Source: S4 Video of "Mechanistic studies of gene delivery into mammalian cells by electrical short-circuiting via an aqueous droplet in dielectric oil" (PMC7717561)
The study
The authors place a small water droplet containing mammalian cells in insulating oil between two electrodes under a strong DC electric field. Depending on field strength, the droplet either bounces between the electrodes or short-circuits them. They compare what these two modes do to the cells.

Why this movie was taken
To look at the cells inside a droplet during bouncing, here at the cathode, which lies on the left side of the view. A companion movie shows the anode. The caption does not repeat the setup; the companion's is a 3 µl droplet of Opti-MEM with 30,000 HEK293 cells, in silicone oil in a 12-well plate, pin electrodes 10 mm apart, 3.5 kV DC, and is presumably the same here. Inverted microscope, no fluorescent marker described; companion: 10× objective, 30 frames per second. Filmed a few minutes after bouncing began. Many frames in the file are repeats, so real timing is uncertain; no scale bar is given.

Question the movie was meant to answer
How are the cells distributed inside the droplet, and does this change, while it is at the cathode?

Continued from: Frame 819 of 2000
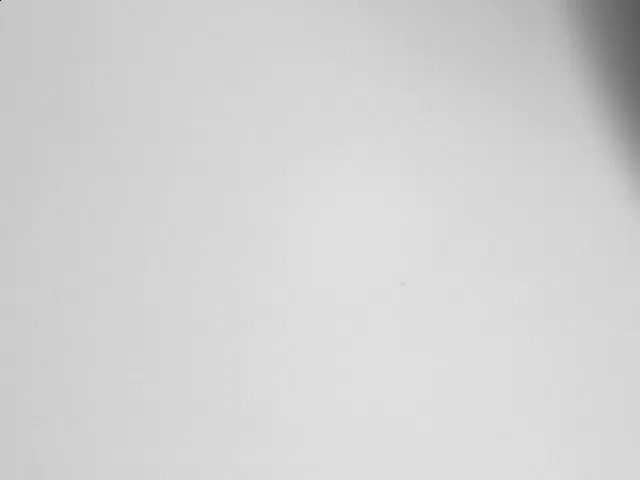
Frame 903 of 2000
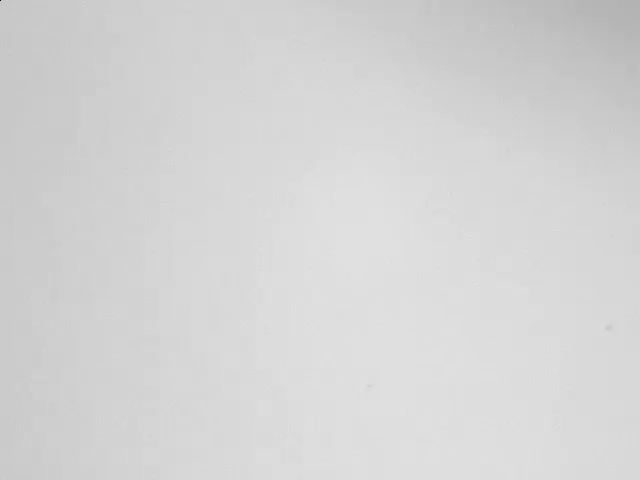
The droplet makes its eighth observed turn near the cathode and leaves again, presumably after an unseen charge exchange. Its HEK293 cells stay crowded on the anode side: sparse medium enters first, the familiar lobes follow, and the same lobes cross back before only oil remains. The raft has turned by about another 2.5°, roughly 14° since the first full visit, while the rim and path are unchanged. The crowding is therefore persistent but not static.

A few small specks, probably single cells, small groups or debris, sit almost against the cathode-side edge of the foremost lobe on arrival, but a clear gap separates them on departure. Specks and lobe lie in nearly the same image rows, and far from the rim, so camera readout and edge refraction explain this poorly. It is better evidence that flow inside the droplet differs between places, perhaps with height, so that small bodies lag more than the cohesive aggregate. A similar gap opened and closed on earlier visits, so most of the displacement reverses.

Two faint specks now lie in the oil, where the last departure left one. One may match the speck behind the anode-facing rim before the turn; neither implies bulk cell loss.

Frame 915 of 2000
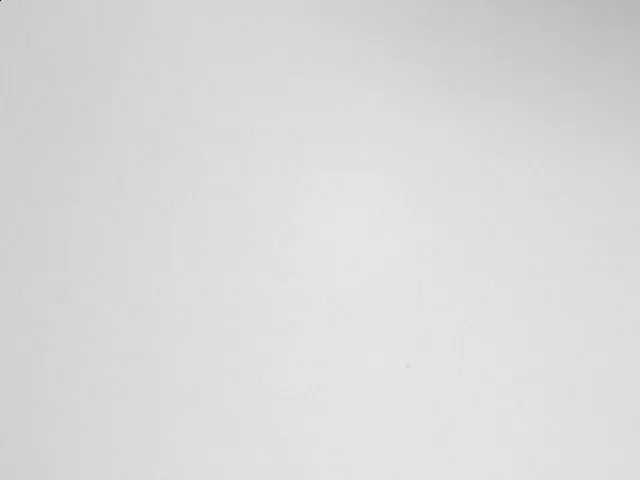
The droplet stays out of view after its eighth observed departure, probably carrying its HEK293 cells on toward the anode, so their anode-side crowding cannot be tested here. The oil holds no cloud of shed cells, which again suggests that the interface encloses the suspension.

Of the two oil specks, the one nearer the anode is no longer visible, most simply because it was drawn out of the field. The other drifts toward the anode and slightly sideways, toward the side where the droplet left, and its steps shrink by about half each time until it almost stops. Oil drawn into the wake would move both this way, with a stronger pull closer to the droplet, and should fade as it recedes, so the gradual slowing fits wake flow. Attraction of a charged speck to the receding droplet would weaken similarly and is not excluded. Whether either speck is debris, a satellite droplet or a lone cell remains unknown.

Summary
A conductive droplet, presumably carrying HEK293 cells in Opti-MEM, bounces in insulating oil, probably because it reverses its charge at each electrode. No contact is in view, though the anode-facing rim is seen turning back each time. From file frame 1 to 915, the droplet turns near the cathode eight times, about every 124 file frames, and its cells ride along; the same continues to the end of the file, with sixteen turns in all. After the opening turn, each full visit shows nearly clear, speck-dotted medium first, then lobed aggregates, then a dense zone at the anode-facing rim. The order reverses on departure (frames 93–155, 216–279, 340–403 and later visits through 903). Only oil lies near the cathode between visits. The lobes move as a unit, as expected if cells adhere to one another, while the contents lag slightly behind the droplet each way, probably through internal flow and shape change. The raft of lobes also turns slowly in one sense, about 2–3° per bounce. The droplet's rim moves about 2.7 times faster leaving the cathode than arriving; in the companion anode movie the anode-bound leg is also the faster, about twofold. A larger charge after the cathode could explain this, whereas leakage of fresh charge alone would not. No cell cloud enters the oil, and no short-circuit is seen. Repeated frames prevent real timing, and the short absences leave actual anode contact inferred.

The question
The cells are unevenly distributed: most lie in aggregates toward the anode-facing side, and few lie toward the cathode. Frames 1–31, 93–125 and 125–155 show this, and every later visit repeats it. The crowding does not disperse or change sides at any turn near the cathode. It does change slowly: besides small displacements that reverse with travel, the raft rotates by about 14° between the first full visit and frame 857, and about 40° by the last, almost without deforming. The companion movie also shows cells crowded on the anode-facing side, with few toward the cathode. The movie answers partly. The pattern and its persistence are clear, but contact is out of view, only part of the droplet is seen at a time, and refraction hides cells at the rim. The dense anode-facing end was already present at frame 1, so the cause of the asymmetry is not shown. Membrane permeability and viability cannot be read.

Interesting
1. The aggregates keep recognisable lobes through repeated reversals. HEK293 cells are known to aggregate in suspension (PMC13316624); cadherin adhesion or DNA from dead cells might bind them here, and cells in the core might then receive less plasmid. Persistence is well supported; the cause is a guess. Test with calcium chelation or DNase, a viability dye and labelled plasmid.

2. Small bodies, possibly single cells or debris, populate the cathode side, while aggregates occupy the anode side. Size-dependent sorting by circulation and settling, or weak electrophoresis, could do this. I am confident of the pattern, not the mechanism. Swap electrode polarity without moving the plate, and compare dispersed cells, preformed aggregates and neutral beads.

3. The raft rotates a little with every bounce, always in the same sense, although the back-and-forth motion might be expected to cancel. The oblique path and the faster anode-bound leg may leave a net circulation; small specks also slip past the foremost lobe and largely return (frames 819–903). The rotation is well supported, its cause is not. If it continued, it would carry the cell mass away from the anode side unless something held it there. Track beads at several depths with a global-shutter, high-speed camera over many more bounces.

